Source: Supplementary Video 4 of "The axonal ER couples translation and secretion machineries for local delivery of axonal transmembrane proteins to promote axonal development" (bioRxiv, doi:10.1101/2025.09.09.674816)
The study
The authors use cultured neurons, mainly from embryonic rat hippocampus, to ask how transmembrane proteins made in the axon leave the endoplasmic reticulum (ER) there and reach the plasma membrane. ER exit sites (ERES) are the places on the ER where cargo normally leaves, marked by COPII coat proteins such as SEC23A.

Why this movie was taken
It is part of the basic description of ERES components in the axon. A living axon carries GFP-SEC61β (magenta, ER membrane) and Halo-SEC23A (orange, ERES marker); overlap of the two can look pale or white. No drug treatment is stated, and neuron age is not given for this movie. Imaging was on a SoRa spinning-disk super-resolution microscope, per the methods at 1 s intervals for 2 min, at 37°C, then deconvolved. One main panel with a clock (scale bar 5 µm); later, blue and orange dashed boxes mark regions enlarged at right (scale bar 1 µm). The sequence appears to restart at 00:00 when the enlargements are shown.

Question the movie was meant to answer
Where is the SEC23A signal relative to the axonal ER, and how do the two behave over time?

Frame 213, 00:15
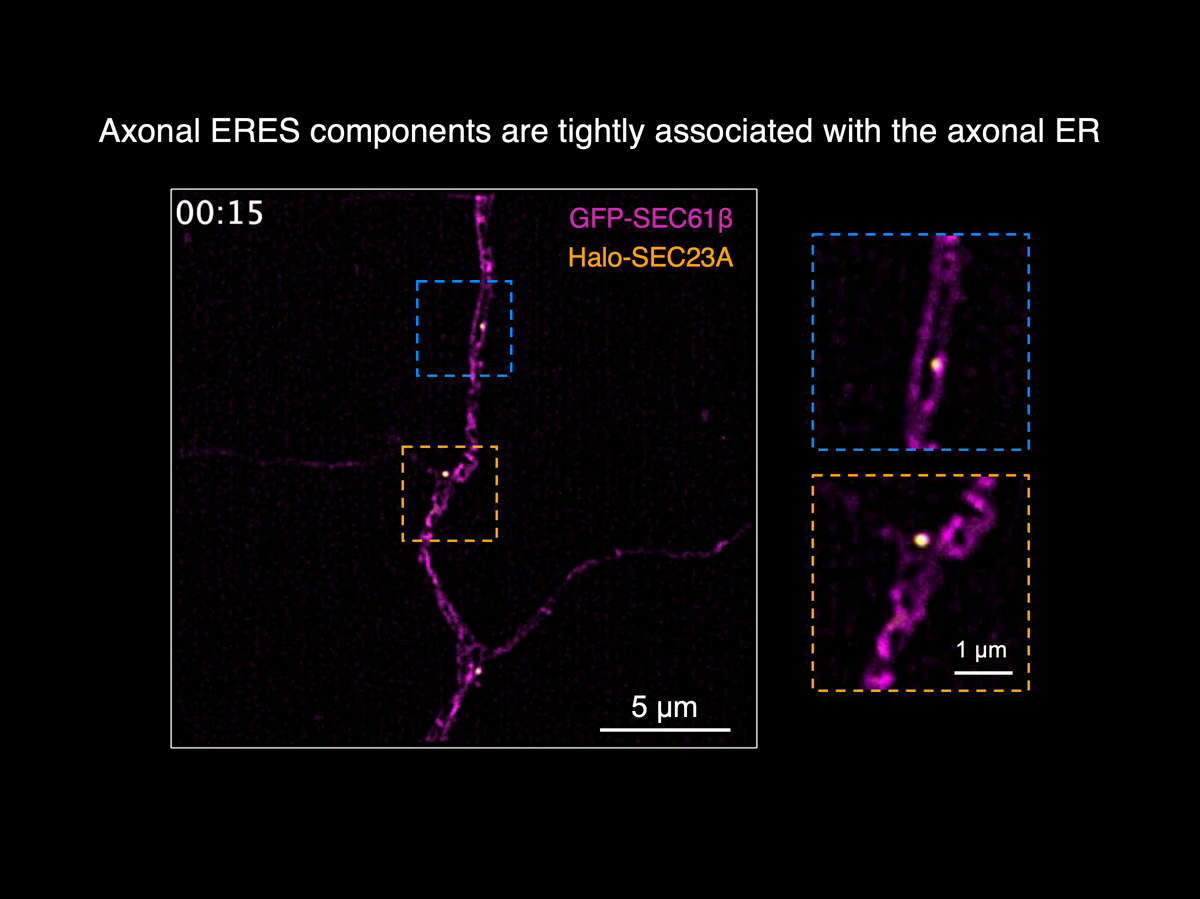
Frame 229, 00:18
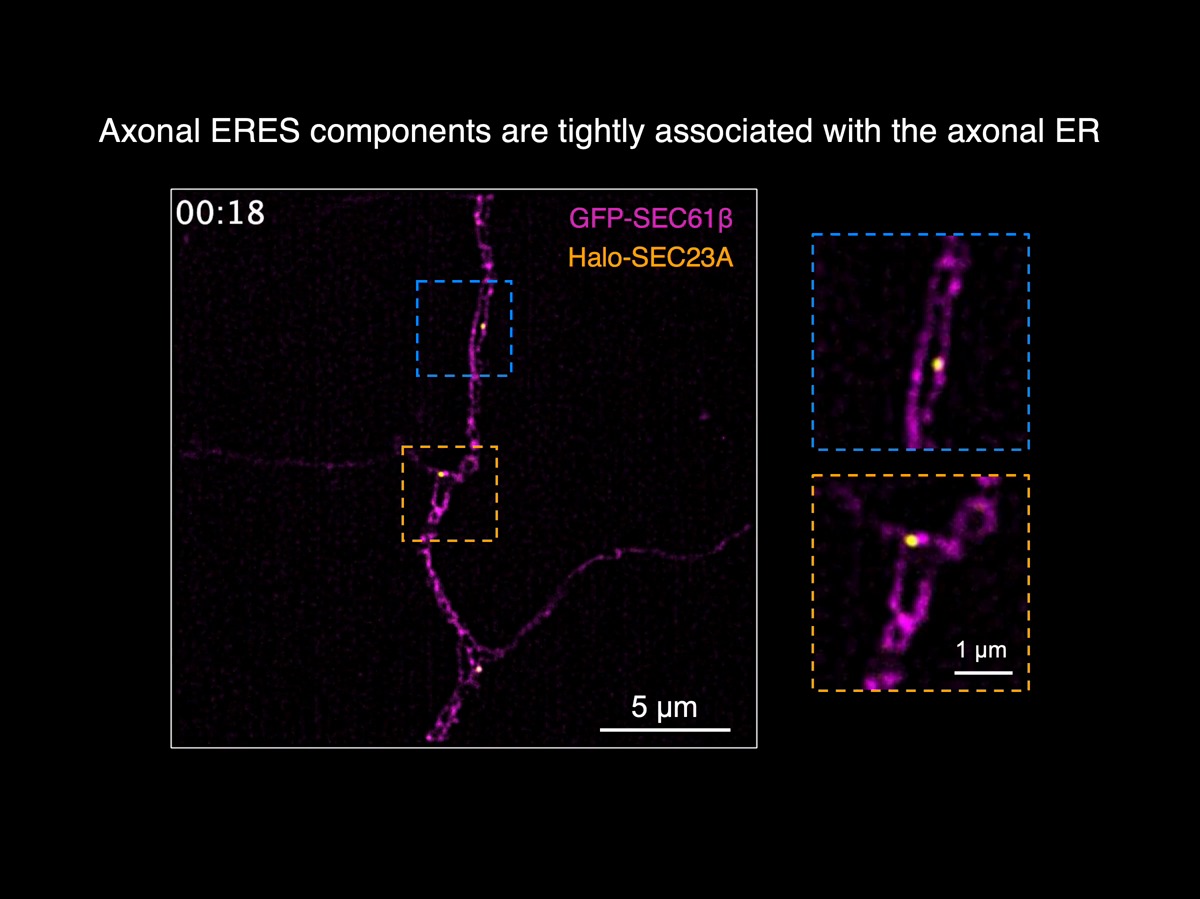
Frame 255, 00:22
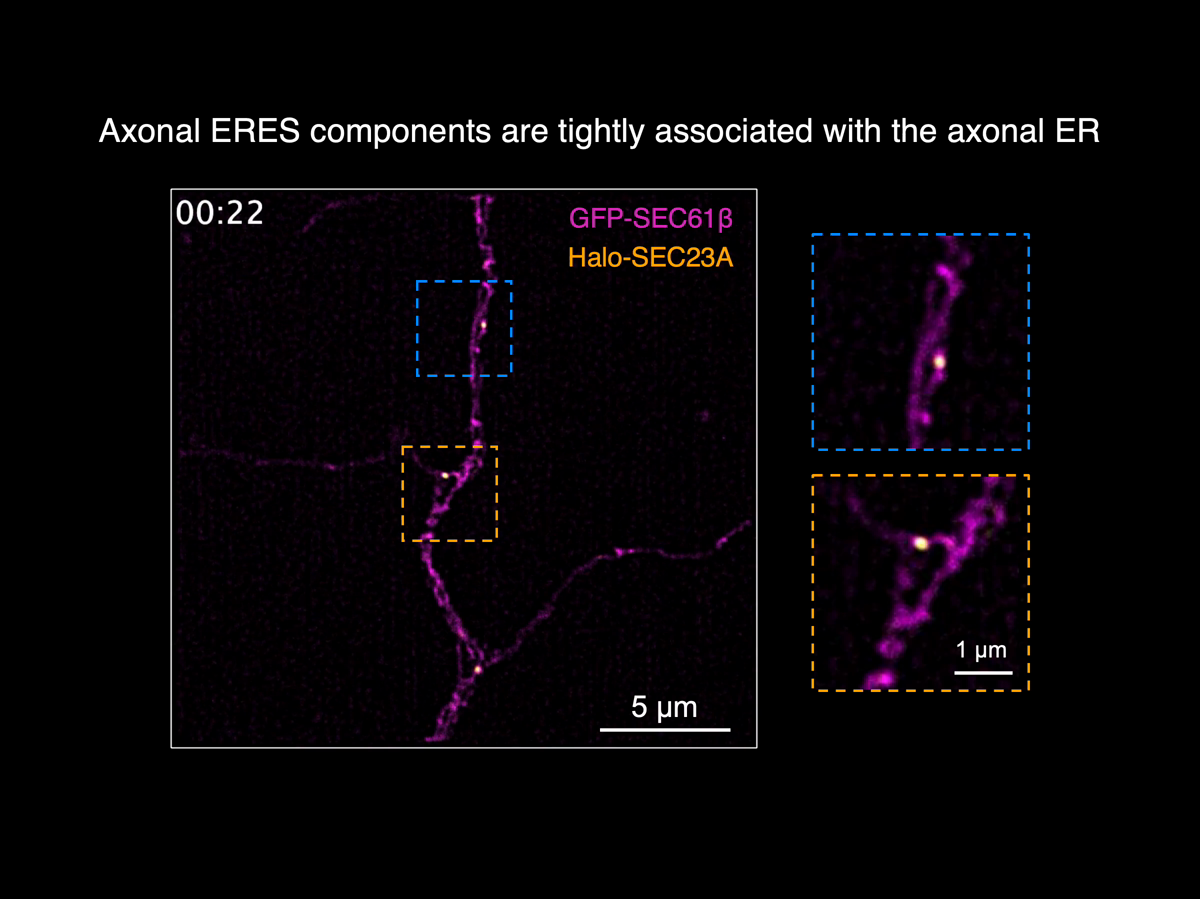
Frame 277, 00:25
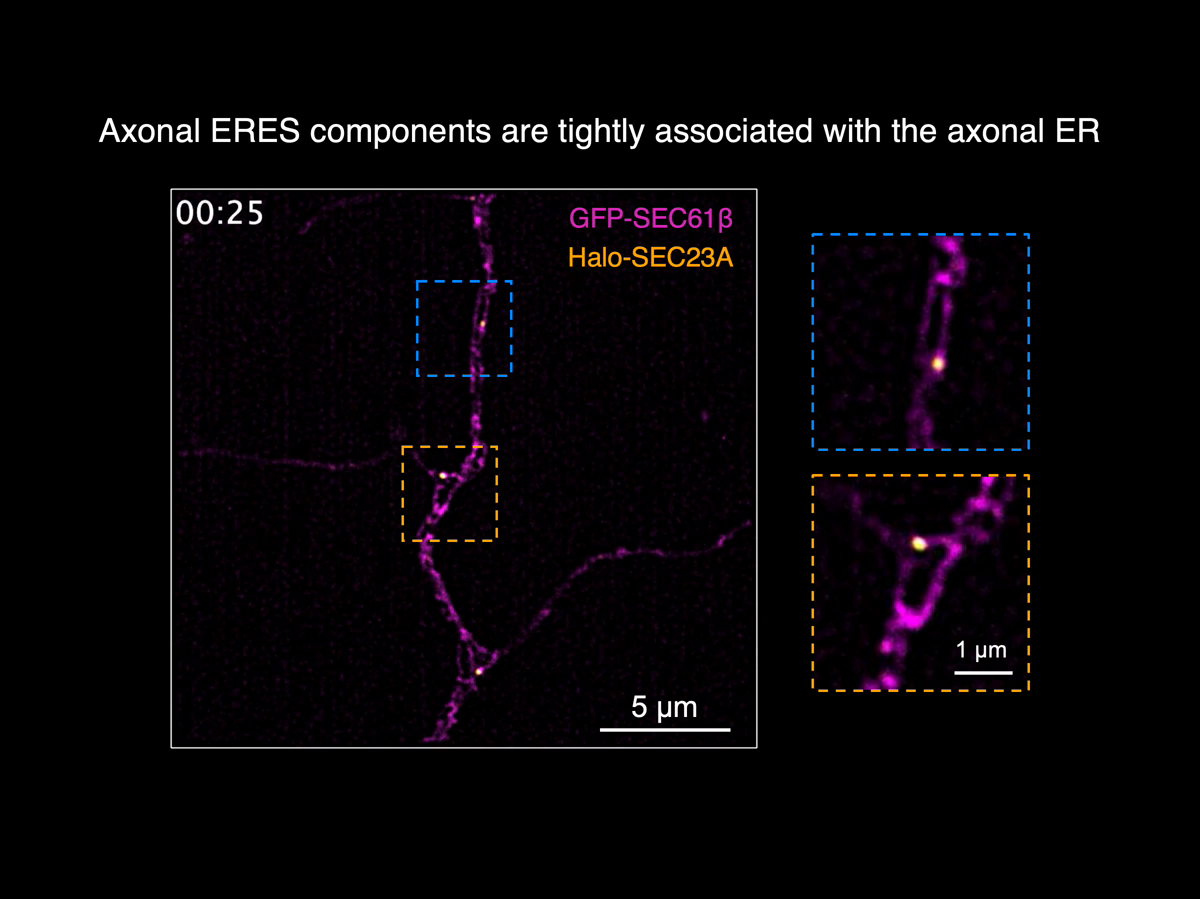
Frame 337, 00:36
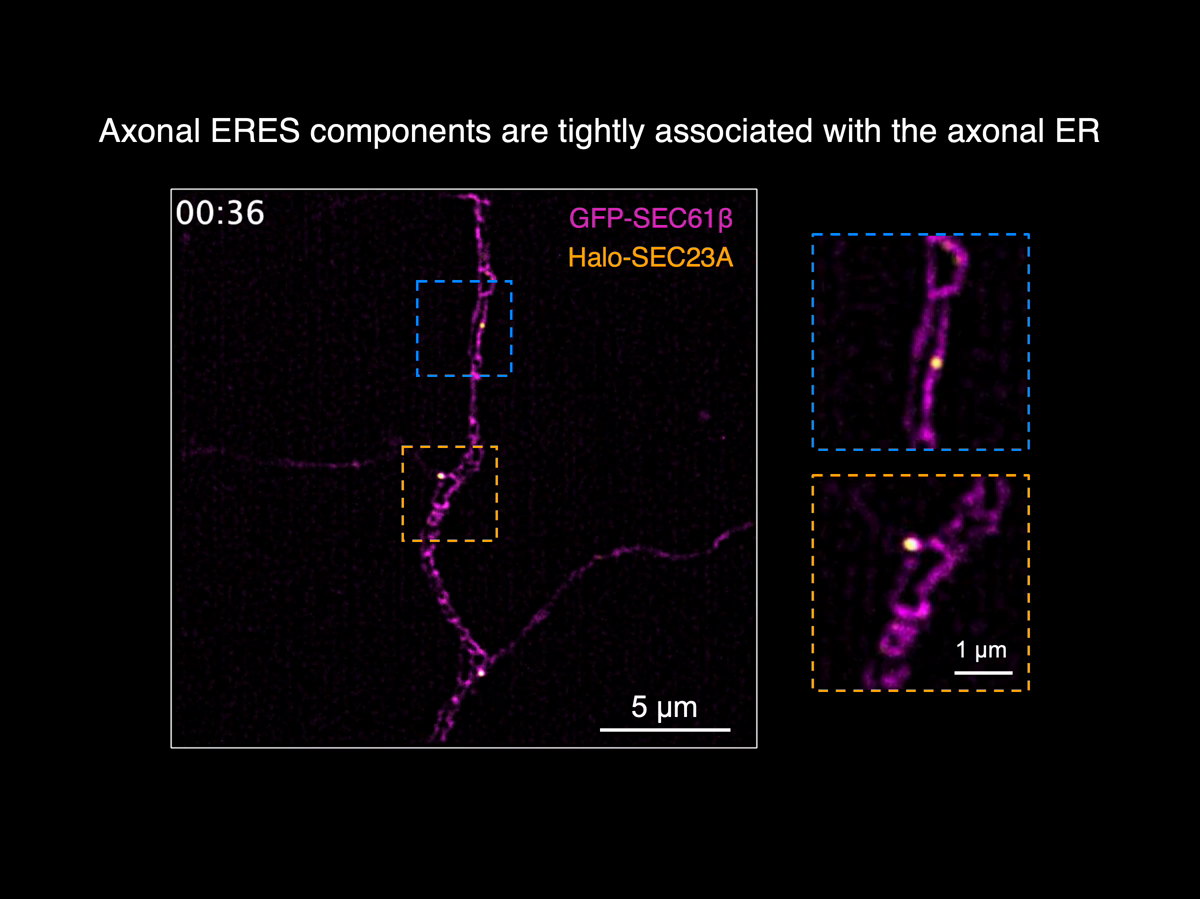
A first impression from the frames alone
An exit site keeps its place while its visible ER links fade and return at the same spot. Seen: the shaft link nearly vanishes at 00:15, 00:51 and 01:20 and is only partial around 01:00 and 01:07. Links return to the same punctum by 00:16, 00:56, 01:02 and 01:08. The coat stays within about 0.3 µm of its start although the ladder, loops and rails around it are rebuilt. Known: in other cells ER tubules can retract, slide and fuse, and exit sites can ride on moving tubules. Inference: a coat domain that only rode on the bulk network should follow it more closely. Membrane coming back to one fixed point suggests either a separate anchor (cytoskeleton, plasma membrane or adhesion at the branch) or a very thin tubule that always holds the site and periodically refills. Under either reading, the exit site would be a fixed organising point for the ER at this branch.

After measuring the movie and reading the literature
Exit site stays put on a flickering tubule
At one axon branch, a protein-export spot stays within about 0.3 µm for 80 seconds while the ER membrane linking it to the main axon brightens and dims; the link is detectable in 72 of 79 images and its flicker is ordinary for the ER in this movie, so a special anchor is possible but not shown.

Tests this finding needs but the movie cannot give: volumetric imaging, a luminal ER marker, bleaching at the punctum, and disruption of microtubules or actin. Continuity and anchoring are therefore untested, and everything below concerns one punctum in one axon.

ER exit sites are COPII-coated patches of ER membrane. The first reader saw one, at an axon branch, keep its place while the tubule joining it to the shaft seemed to vanish and return, and proposed either an anchor or a thin persistent tubule.

The position claim holds. In 79 of 79 images the SEC23A punctum is within about 0.29 µm of its start, with a 20-25% uncertainty because the two scale bars disagree.

The flicker is real: the link runs from 14 to 201 display units. Whether it is ever lost depends on the control. Dark holes beside the same punctum never exceed 9.6, and the link is above that in all 79 images. A stricter control, the same best-ray statistic on the empty side of the shaft, leaves the link detectable in 72 of 79; seven images, including three in a row and the one at 01:20, cannot be told from nothing. At 00:15 the link is present; at 00:51 it is marginal.

The flicker is also ordinary. In the same window statistic the link varies as much as shaft ER and less than dimmer ER. No z-stack is mentioned for this 1 s, 2D-deconvolved imaging, so a tubule dipping out of focus would look like this.

One result favours the reader. The punctum follows surrounding ER steps only weakly (rho 0.20 and 0.09), although the method recovers added rigid steps (0.58 and 0.51). Its displacement is also somewhat smaller than that of linked ER nodes, which carry larger tracking errors. Some independence from the bulk shaft ER is likely, but a side tubule at a branch would show it without any anchor. Of the two other puncta, the branch one is confined and the shaft one moves up to about 1 µm. No other opened movie pairs SEC23A with an ER marker.

My reading is a stable coat domain on a thin tubule or junction, about 0.65 likely; an anchor is about 0.2.

The paper already reports that exit sites stay stably associated with tubular ER and make short movements as it rearranges, and Supplementary Fig. 6m prints this site at 52 s with a faint link and at 56 s with a clear one. PMC7390636 shows stable COPII domains on remodelling ER in other cells. Only the unremarked flicker is left, and it is not unusual in size.

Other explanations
(1) Separate anchor (cytoskeleton, plasma membrane, adhesion). For: confinement here and at a second branch punctum; weak coupling to ER steps despite a working positive control. Against: no anchor marker or perturbation; a side tubule at a junction need not follow the shaft rigidly; some ER nodes cover similar ranges. About 0.2. (2) Brief true disconnection and reconnection at the same point. For: 7 of 79 images without a detectable link, three consecutive. Against: all 79 are above the adjacent-hole control, and detection limits explain the rest. About 0.1. (3) Purely focus, deconvolution or compression artefact. For: single-plane 2D deconvolution, and shaft ER flickers as much. Against: adjacent holes stay dark while the link swings. About 0.05 as the whole cause, likely a contributor.

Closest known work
PMC7390636 (opened) is nearest: in COS-7, HeLa and U2OS cells COPII puncta including SEC23A stay with tubular ER for 2 min (about 98-100% in COS-7), are relatively stable, usually recover at the same place after bleaching, and sometimes travel with sliding tubules. Same: stable COPII domain on remodelling ER. Different: non-neuronal, no axon branch, no link flicker. PMC11338522 (passages): axonal ER-ribosome contacts enriched at branch points; no exit-site tracking in those passages. PMC8440873 (passages): review of axon-branch cytoskeleton and ER; no exit-site anchoring in those passages. PMC6628656 (abstract opening only): atlastin loss reduces peripheral COPII formation. What is left as new: only the unremarked link flicker at one branch site, which is ordinary in size.

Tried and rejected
The first-draft claim that the link never disappears was withdrawn after the empty-side control. A first node-tracking run was contaminated by scale-bar text and redone. A first bottleneck with a global shaft mask was unstable, replaced by checks. The correlation of link brightness with punctum-shaft gap (rho -0.56) was discarded because link light enters the gap estimate; the correlation with punctum x position (rho 0.39) may only reflect the shared slow trend. The rise of ER-channel signal at the punctum (about 150 to 221) was not pursued because the SEC23A display is saturated and its colour table probably adds blue. A check failed for memory; parts of checks stopped on errors and were rerun.

